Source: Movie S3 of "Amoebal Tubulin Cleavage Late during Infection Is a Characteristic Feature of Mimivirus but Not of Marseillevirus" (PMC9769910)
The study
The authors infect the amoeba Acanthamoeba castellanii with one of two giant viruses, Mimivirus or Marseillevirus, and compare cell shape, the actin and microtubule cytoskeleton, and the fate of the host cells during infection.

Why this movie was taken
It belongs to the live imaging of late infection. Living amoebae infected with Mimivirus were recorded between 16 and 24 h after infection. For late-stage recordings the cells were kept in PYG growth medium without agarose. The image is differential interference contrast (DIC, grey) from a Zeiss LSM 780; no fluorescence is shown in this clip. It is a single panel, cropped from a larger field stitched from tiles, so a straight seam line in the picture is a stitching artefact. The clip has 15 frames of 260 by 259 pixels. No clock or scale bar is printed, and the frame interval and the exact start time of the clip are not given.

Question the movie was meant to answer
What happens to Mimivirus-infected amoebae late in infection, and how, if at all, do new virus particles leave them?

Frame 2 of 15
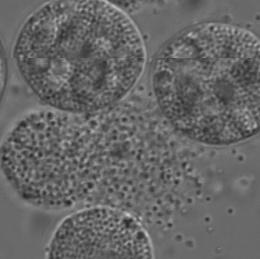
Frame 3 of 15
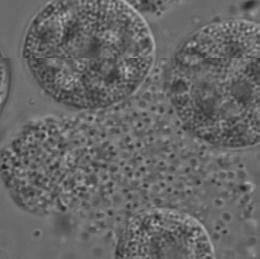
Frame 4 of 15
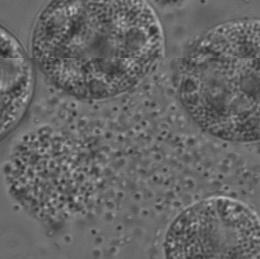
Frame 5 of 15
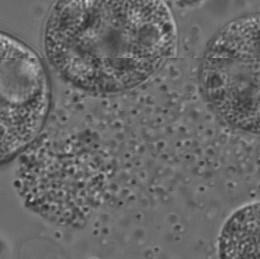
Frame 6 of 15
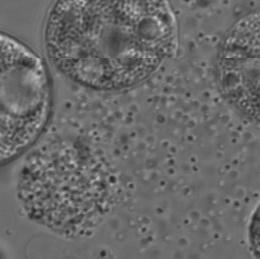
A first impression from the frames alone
The lysed cell leaves a cohesive, membrane-poor granule body that persists to the end of the clip. Frames show a fast outpouring by frame 2. A crowded remnant about as wide as the original cell then drifts as one body through frame 15, while free particles thin out beside it. Its granules are more widely spaced than in the intact cell. Together, unchanged width and wider spacing suggest a gel that lost part of its load and relaxed or swelled, not an untouched half of the cell. Loose 0.7 µm particles would be expected to scatter by Brownian motion. Inference: cytoplasmic gel, virion surface fibrils, or released DNA or polysaccharide binds them. Lysis may therefore release two virus populations, single particles and one large aggregate that a grazing amoeba could swallow whole.

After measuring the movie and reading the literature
Burst amoeba leaves a lasting clump of particles
In the one fast-bursting amoeba filmed here, only part of the virus-sized particles escaped; the rest stayed as a clump about as wide as the original cell to the end of the clip, and what held it together was not tested.

What is missing comes first. Saying what holds this remnant together needs membrane, DNA and capsid labels, z-stacks, known frame times and dispersal tests. None exists in these clips. The central-core test that could be run came out against a uniform gel.

What is seen, in one cell: a packed amoeba ruptures between frames 1 and 2 and pours particles to one side. A crowded body stays behind in 14 of 14 later frames. It is about as wide as the original cell and, if anything, shrinks slightly. Its granules are more widely spaced, 5.0 px before and about 5.9 px after, while intact neighbours stay at 4.5-5.1 px. The change is present by frame 2, so loss of part of the load explains it without swelling.

Cohesion is partly supported. Over a 34 px radius the pattern repeats in 5 of 5 consecutive pairs from frame 10 (r 0.41-0.57 against nulls of 0.16-0.23), and free fluid stays at its null in 4 of 4 pairs. Against this, most earlier pairs are at or near null, 10->15 is only 0.28 against 0.20, and the central 22 px are near null although a neighbour reaches 0.88 at 13->14. Neighbours also fail in some pairs, so these negatives are not clean. A fixed outer zone is a deduction; it was not registered separately.

The reader's claim that free particles thin out is not supported by my counts: intact cells contaminate frames 3-6, and frames 7-15 are flat.

One other Mimivirus cell, in the gradual-lysis movie S4, leaves a remnant, but its pattern is clearly kept in only 2 of 7 pairs. A Marseillevirus cell in S5 also leaves a granular body through frame 66, by eye, which weakens a Mimivirus-specific binder. A residual host scaffold is the most economical reading; a partial membrane is not excluded, given a thin edge line in frames 3 and 6.

The paper says many cells 'burst completely', yet its Fig 3B pictures such clumps without comment. For Tupanvirus, PMC6336878 reports cytoskeleton of lysed amoebae that stays adherent. Ten searches of open titles and abstracts found no paper following virions retained in a burst cell, which is not proof of absence. What is left as new is a small measured qualification of complete bursting in one cell. Two infectious populations and uptake of the clump by amoebae are speculation here.

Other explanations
(1) Partial membrane ghost around a mobile suspension (about 20%). For: edge line in frames 3 and 6, near-null core. Against: ragged rim, protruding granules, 34 px pattern repeats. No membrane dye.
(2) Virion-virion sticking by fibrils or glycans (about 12%). For: pairs and chains among free particles; polysaccharide coat (PMC8456856, abstract only). Against: most ejected particles separate; a Marseillevirus remnant also persists (by eye, one cell).
(3) Released DNA or polysaccharide mesh (about 5%). Nothing for or against in DIC.
(4) Unbound particles settled on the glass, or focus/stitch artefact (about 3%). Against: fluid control at null while the body repeats; neighbours keep spacing. Focus or interval differences may explain the low early correlations.

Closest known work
Nearest: PMC9769910 (source, opened by passages and Fig 3): pictures the same kind of remnant. Left as new here: only the measurements (spacing, width, partial pattern retention) in one cell.
PMC6336878 (opened by passages): Tupanvirus; cytoskeleton of lysed amoebae remains visible and adherent at 24 hpi. Same: a host scaffold outlasts lysis. Differs: other virus, no single cell followed through lysis.
PMC11285858 (opened by passages): time-lapse of APMV, Tupanvirus and M4; debris from lysed cells marked; no retained-virion analysis in those passages.
PMC8552732 (opened by passages): pandoravirus released from amoebae that gradually shrink; closer to S4.
PMC7930090 (opened by passages): Pithoviridae-like virus, 280-660 virions per cell; no post-burst remnant in those passages.
PMC4113263, PMC3417393 (opened by passages): fibrils or their loss; nothing on post-lysis clumps.
PMC8456856, PMC1828621: not opened, search abstracts only.

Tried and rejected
Texture segmentation merged the body with neighbours and plume. Swelling rejected (width flat or falling). Stiffening with time not claimed: the rise after frame 9 is weak in the 22 px core, and neighbour correlations also vary between pairs. Free-particle decline from window counts withdrawn: intact cells enter the window in frames 3-6 and later counts are flat. Loose settled particles rejected by the fluid control. A Mimivirus-specific binder weakened, not excluded, by S5. Retained fraction not calculated: one DIC plane. Not run: annulus-only registration, granule-by-granule tracking, measurement of S5, viewing of S2.

